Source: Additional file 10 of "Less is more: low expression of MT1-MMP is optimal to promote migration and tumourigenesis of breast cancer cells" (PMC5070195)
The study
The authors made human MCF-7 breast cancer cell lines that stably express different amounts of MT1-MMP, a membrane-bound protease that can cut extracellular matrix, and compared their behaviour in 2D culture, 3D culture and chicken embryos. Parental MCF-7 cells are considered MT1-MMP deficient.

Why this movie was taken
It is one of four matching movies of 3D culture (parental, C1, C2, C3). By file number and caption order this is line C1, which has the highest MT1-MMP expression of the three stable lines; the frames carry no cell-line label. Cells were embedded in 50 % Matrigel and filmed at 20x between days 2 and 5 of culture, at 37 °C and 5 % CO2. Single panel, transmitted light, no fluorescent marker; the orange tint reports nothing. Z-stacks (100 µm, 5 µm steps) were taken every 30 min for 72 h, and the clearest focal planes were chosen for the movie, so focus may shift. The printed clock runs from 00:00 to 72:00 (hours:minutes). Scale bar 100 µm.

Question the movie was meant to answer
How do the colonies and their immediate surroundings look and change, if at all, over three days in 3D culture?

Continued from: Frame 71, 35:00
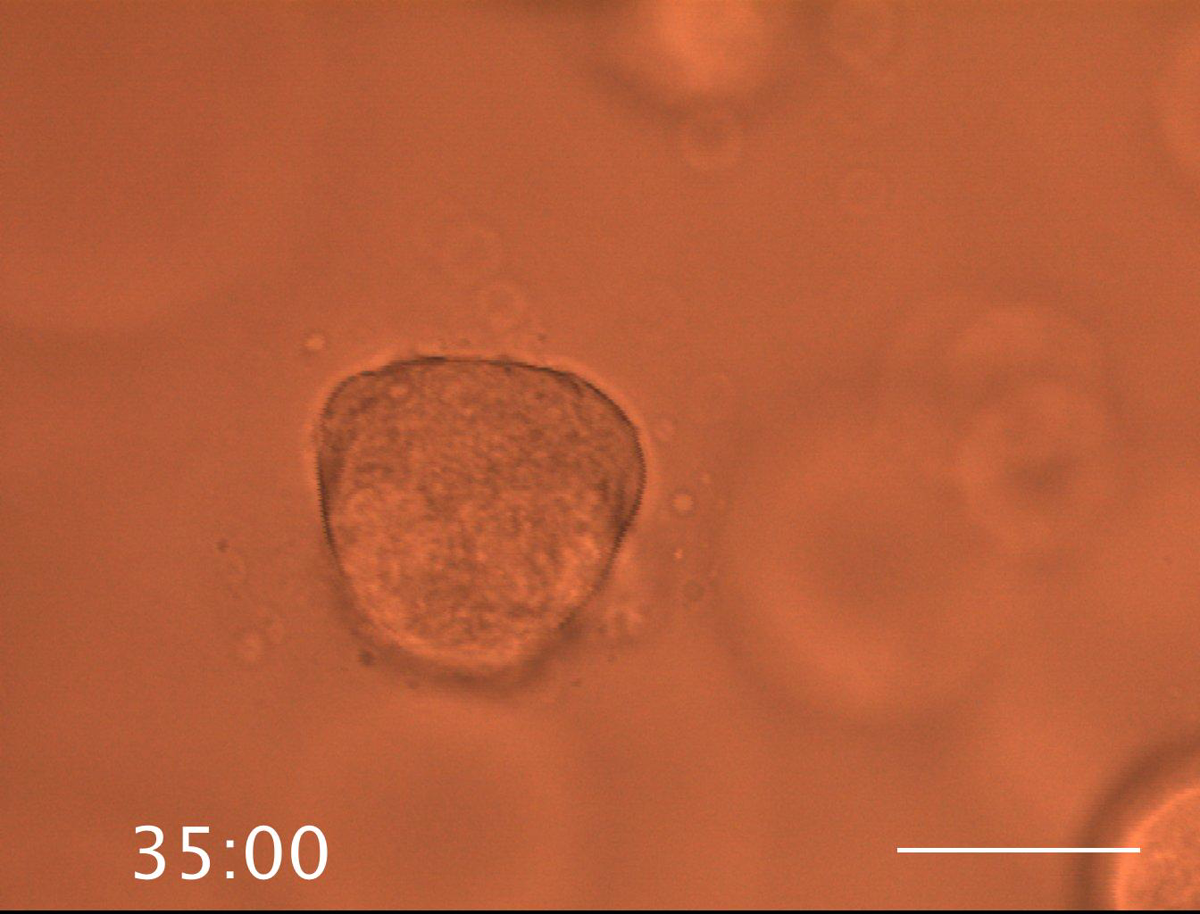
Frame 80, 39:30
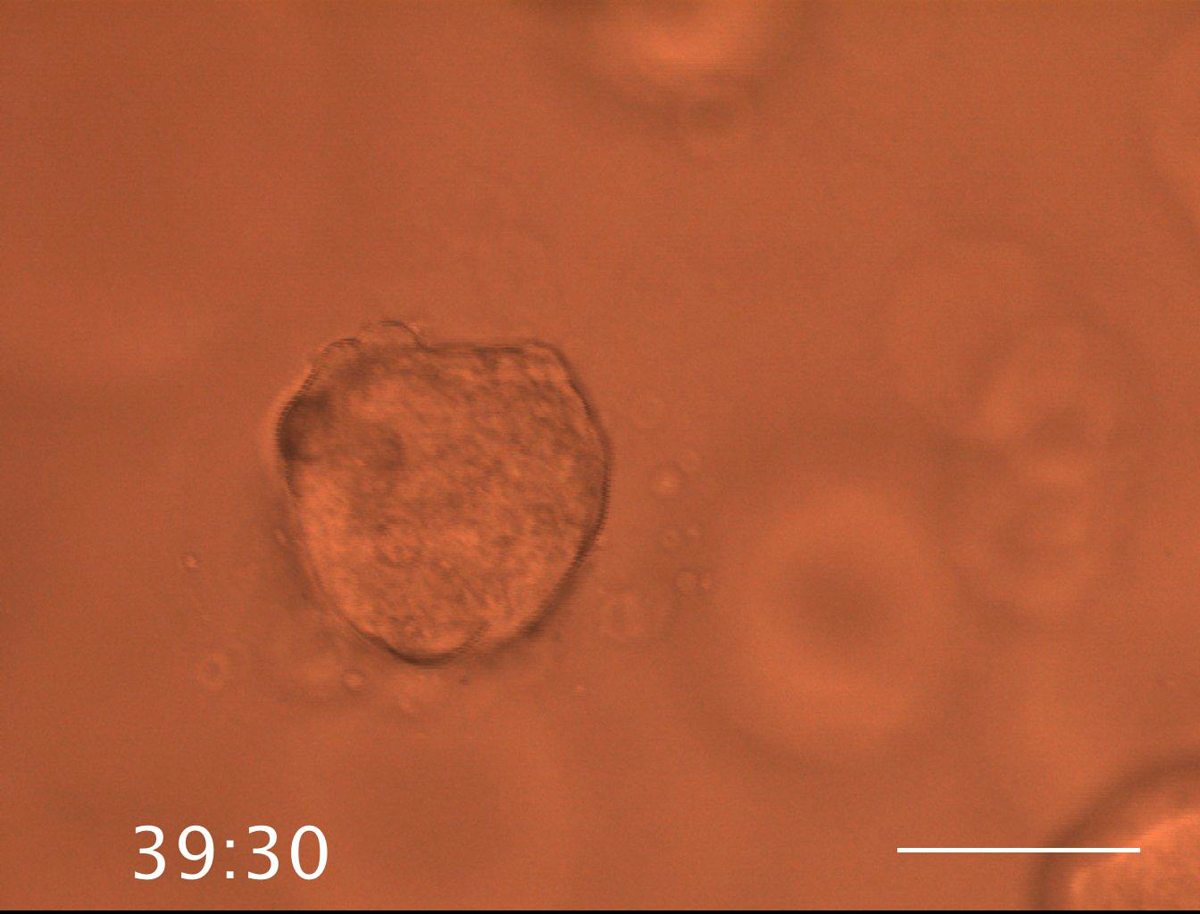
Cells at the large colony's flattened face are now pushing outward while the middle of that face stays back, so the two shoulders become separate protrusions. The face dips slightly by 37:00 and is clearly notched by 38:00, with a small bleb beside one shoulder. At 38:30 a rounded knob about 20–25 µm across, cell-sized or a large bleb, stands on the other shoulder. By 39:00 it is gone and a similar lobe stands on the first, and by 39:30 that has been replaced by low, overlapping caps. Locally weaker cortical tension or adhesion probably lets cells bulge before contractility and E-cadherin junctions draw them back within half an hour, though turning or a change of focal plane could hide a lobe. A dark patch now lies on the adjacent flank, perhaps the same cell seen face-on, or a dense or dying cell.

The colony remains about 135–140 µm across, so this is remodelling more than growth. Its centre shifts about 13 µm, and small bodies on both flanks shift 5–11 µm to the same side, so much of this is field or gel drift rather than migration. The smaller colony's outward travel has largely stalled. No cell escapes, and the gel shows no track.

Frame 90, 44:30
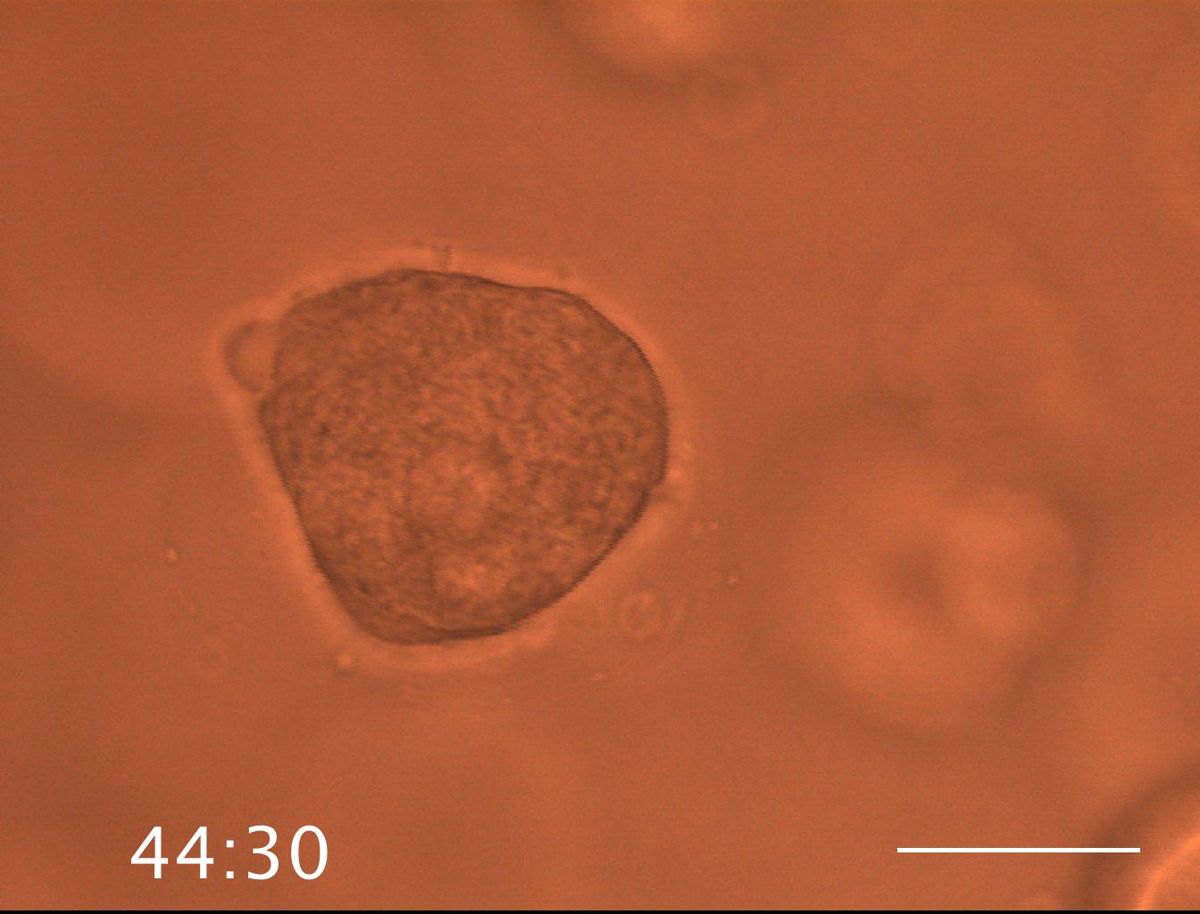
The large colony is spreading outward while sealing its notch. It widens steadily from about 140 to 165 µm by 43:30–44:00, then levels off. A small body lying beside one flank stays nearly still until the advancing margin reaches it at about 43:00, then is pushed outward with it. Debris on opposite flanks separates by roughly 10 µm, suggesting real expansion that pushes the gel aside. Division alone is too slow for this: such enlargement, if roughly spherical, would add about half the volume in 4 h. Flattening, swelling or merging with a cluster at another depth is more plausible, and a shift of focal plane through the colony may exaggerate it.

The dark patch gives way to a bulging lobe on that flank at 40:00–40:30, consistent with a cell protruding there, and the lobe is absorbed by 41:00. The two shoulders also subside, leaving a cohesive, blunt triangular body by 43:30. By 44:30 a pale, smooth-edged bulge, about 20–30 µm across, projects nearby: probably a large bleb or swollen cell, still attached. Beside the colony, a blurred small body appears to approach and overlap a ring-shaped one, though depth is unknown. The gel shows no track.

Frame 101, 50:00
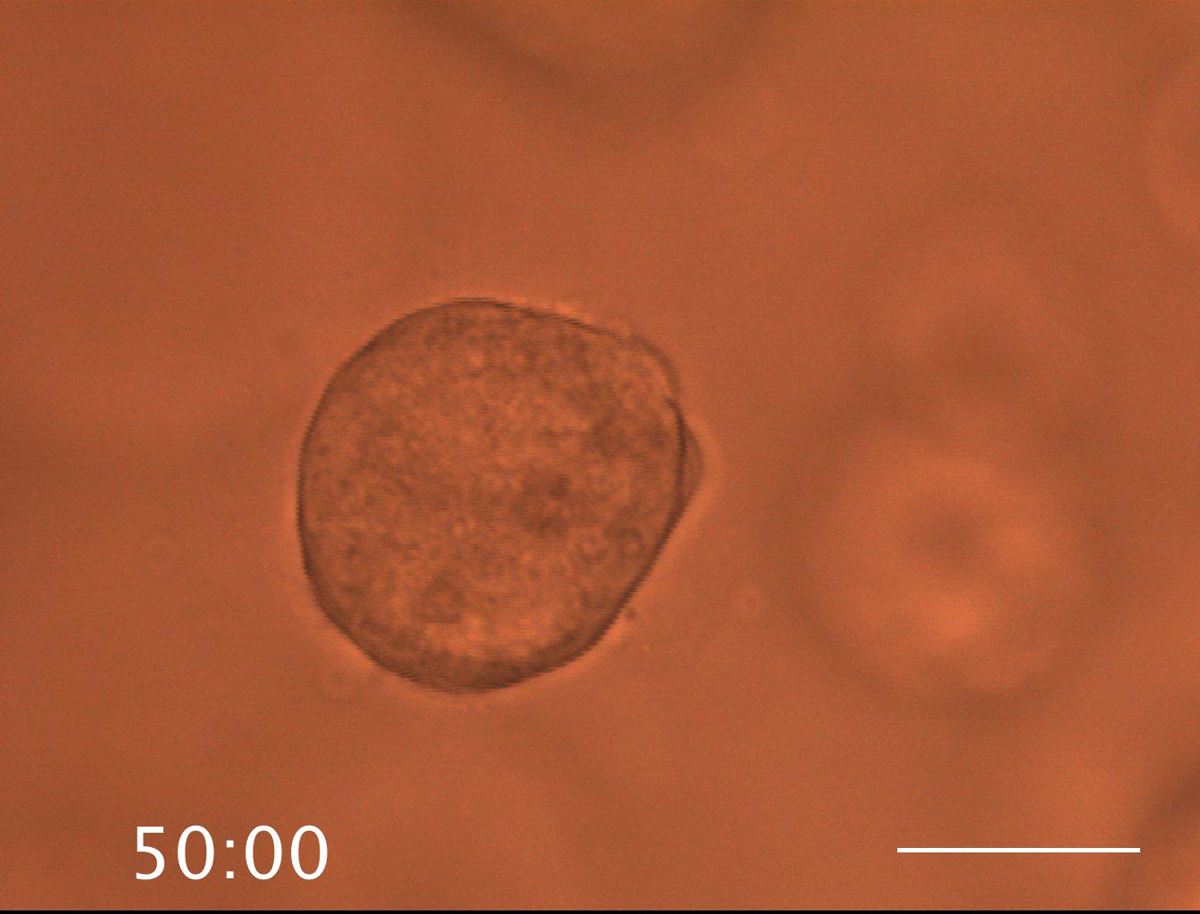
The large colony has stopped expanding and is rounding up again, while single cells or large blebs keep pushing out at changing sites and being drawn back. Its width stays near 160 µm, so the earlier enlargement was a limited episode, and contractility and cell–cell adhesion are probably turning the blunt triangle into a near-circle.

The pale bulge seen at 44:30 is gone by 45:30 with no body left beside that flank, which fits retraction better than detachment. On the opposite flank, a shoulder grows into a cell-sized bulge by 47:00. At 48:00 a smaller pale bleb occupies that area and a dark body protrudes at the lower end, though a focal jump may have revealed both. At 48:30 a dark knob stands lower on the same flank and flattens into a low cap. The lower end is a blunt point at 49:00 and smooth by 50:00, while low caps persist on the flank. A dark patch, visible inside from 48:30 and fainter by 50:00, keeps its place within about 10 µm of the outline, which argues against large rotation over these 1.5 h and favours real protrusion and retraction. No cell clearly escapes, and no track is visible.

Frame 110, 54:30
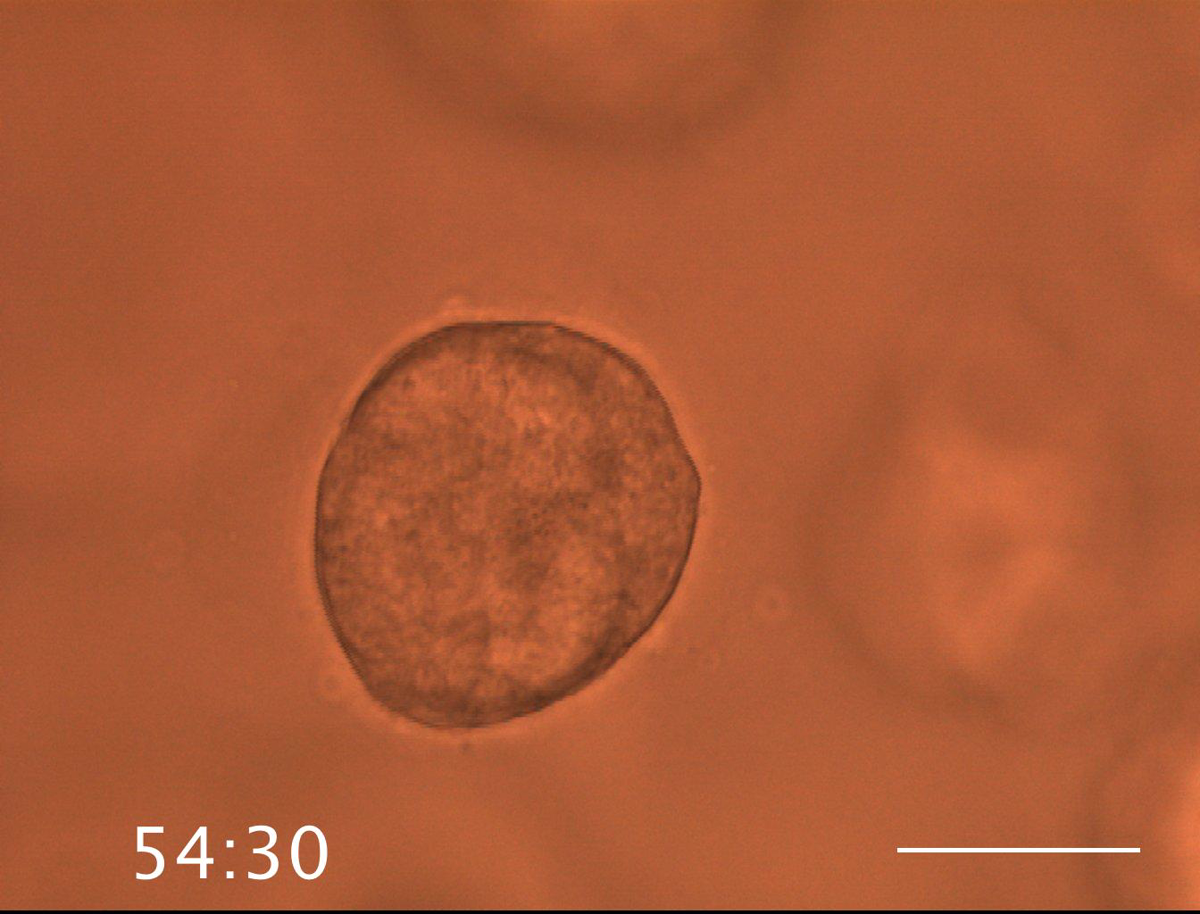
The large colony keeps its size but again pushes cells outward and then draws them back, which suggests that growth has paused while contractile remodelling continues. The low caps on one flank bulge further by 51:00, and a rounded knob about 15 µm across, cell-sized or a large bleb, stands out at 51:30. By 52:00 the knob and caps have given way to one smooth, blunt lobe, which flattens by 53:00 and leaves only a slight corner at 54:30. With no separate body left beside it, reabsorption is likelier than escape, and cortical tension acting through intact junctions would explain the smoothing; rotation could also hide the knob.

The lower end advances as a blunt point at 51:00, then rounds off, while the adjoining straight flank fills out. The colony's centre ends about 12 µm further that way. Ring-like bodies beside it do not follow; instead they move about 14 µm further apart, so the colony is shifting slowly through the gel and pressing it sideways. The edge colony's blurred margin shifts similarly, however, so pushing by that neighbour, or a focus change, remains possible. No track is visible.

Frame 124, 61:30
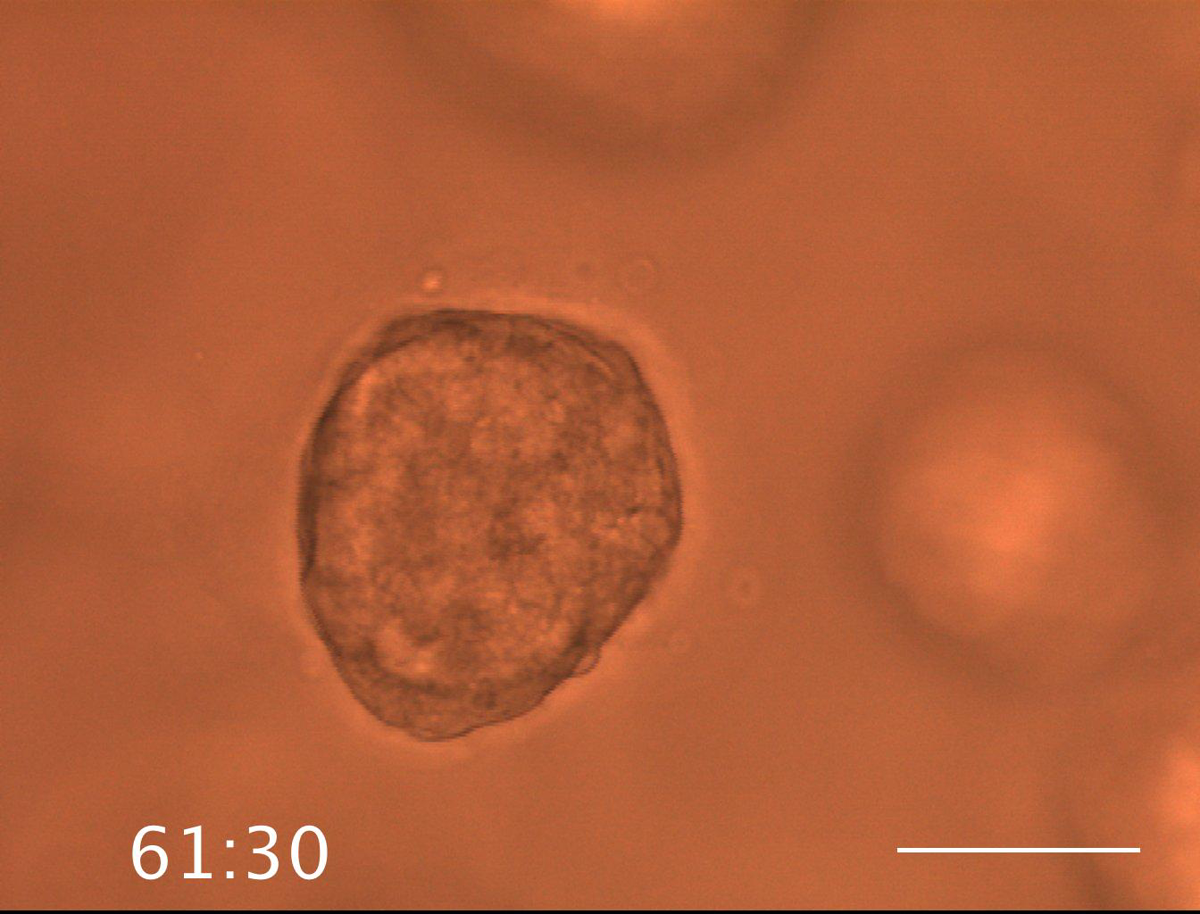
Cells at the large colony's lower end push out as a group and stay out, unlike the short-lived bulges earlier. By 57:00 they form a shallow cap, about 20 µm deep and several cells wide, beyond a dark arc that probably marks the former edge; it persists to 61:30. The colony lengthens by about 10 µm while its width stays near 160 µm, so this looks like cells being redistributed more than growth, though a new focal plane may help reveal the cap. Intact adhesion probably keeps it part of the colony.

Two rounded bodies about 15–20 µm across flank the upper end at 59:00 and are gone by 60:30. Bleb retraction is plausible, but a faint ring nearby at 61:30 leaves shedding possible. By then a smaller bleb has formed near the cap.

The colony's slight sideways shift is shared by a nearby ring-like body, so it is not evidence of migration. The neighbouring blurred colony looks rounder, through compaction or a change in depth. No track is visible.

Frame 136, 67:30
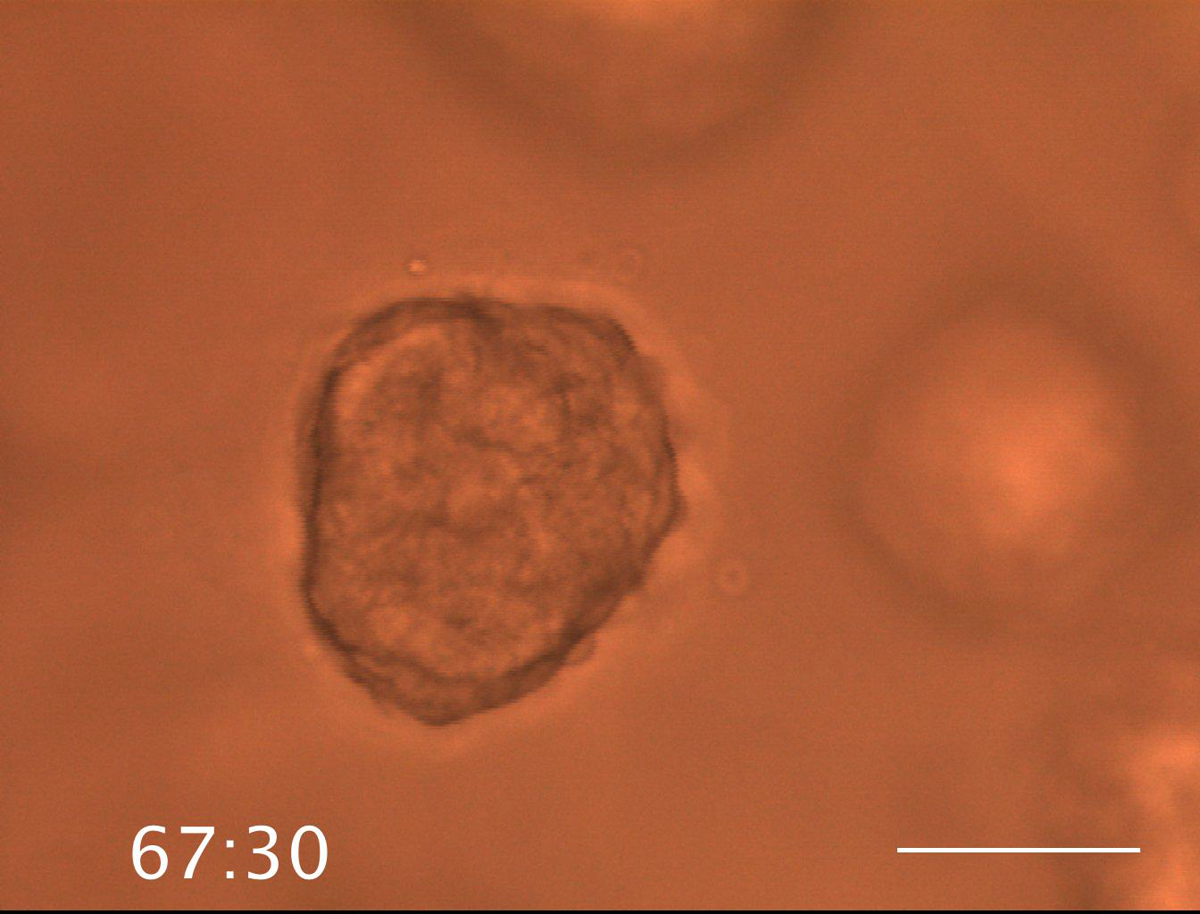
The large colony has stopped growing but still pushes small protrusions from its surface and draws them back, so active contractility persists without net spreading. A low bleb forms at the tip of the lower cap by 62:30, and at 63:30 a rounded body about 15 µm across projects there, joined to the margin or barely touching it. By 64:30 no separate body remains; the end is drawn to a narrow, round-tipped point that shortens to a blunt tip by 67:30. A bleb or small cell pulled back in is likelier than escape, although a shed body could have left focus. A similar body on the upper flank at 63:30 is also gone an hour later, whereas the small bleb beside the cap is still present at 67:30.

The cap persists but is slightly shallower, and the colony stays about 160 by 175 µm. Its small shift is shared by debris, so it is mostly drift. The blurred neighbour shifts further, perhaps migrating or changing depth. No track is visible.

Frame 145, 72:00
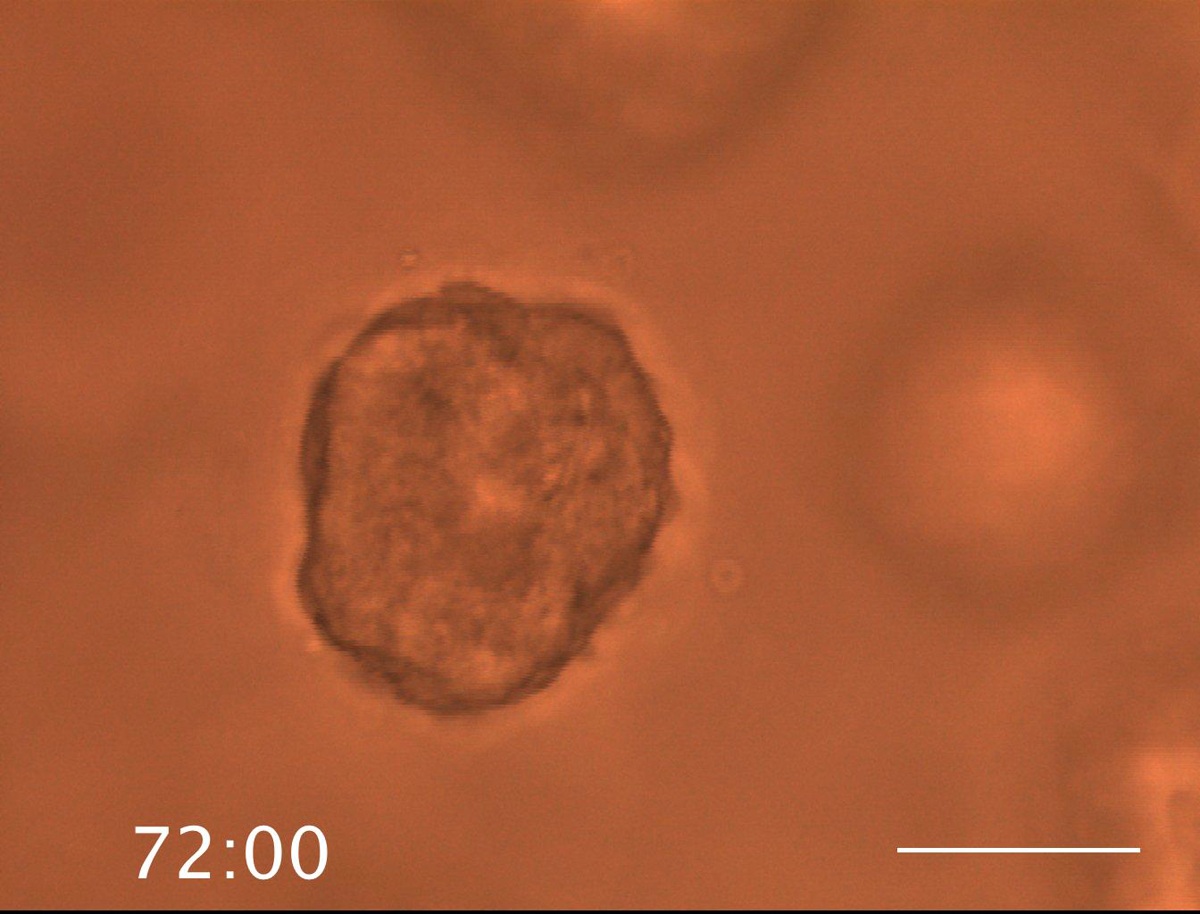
The large colony keeps remodelling its surface without growing: its cells draw in the lower point while a new bulge forms at the opposite end. The tip is still narrow at 68:00, broadens by 69:00 and is mostly rounded by 72:00, fitting reabsorption of the cap under cortical tension and intact adhesion. A low bump, about one cell wide, appears on the upper margin by 69:00 and persists, and one flank becomes slightly indented. The bleb beside the cap is no longer distinct. A pale central patch from about 70:00 could be a small cavity, but uneven packing or focus is as likely.

The blurred neighbour shifts about 15–20 µm while debris moves only a few, so migration or a depth change remains possible.

Over three days, the colony widened from about 95 to 155 µm yet stayed cohesive, with no clear cell escape or matrix track. Finer proteolysis would be invisible here, and MT1-MMP's contribution cannot be judged without the parental movie.

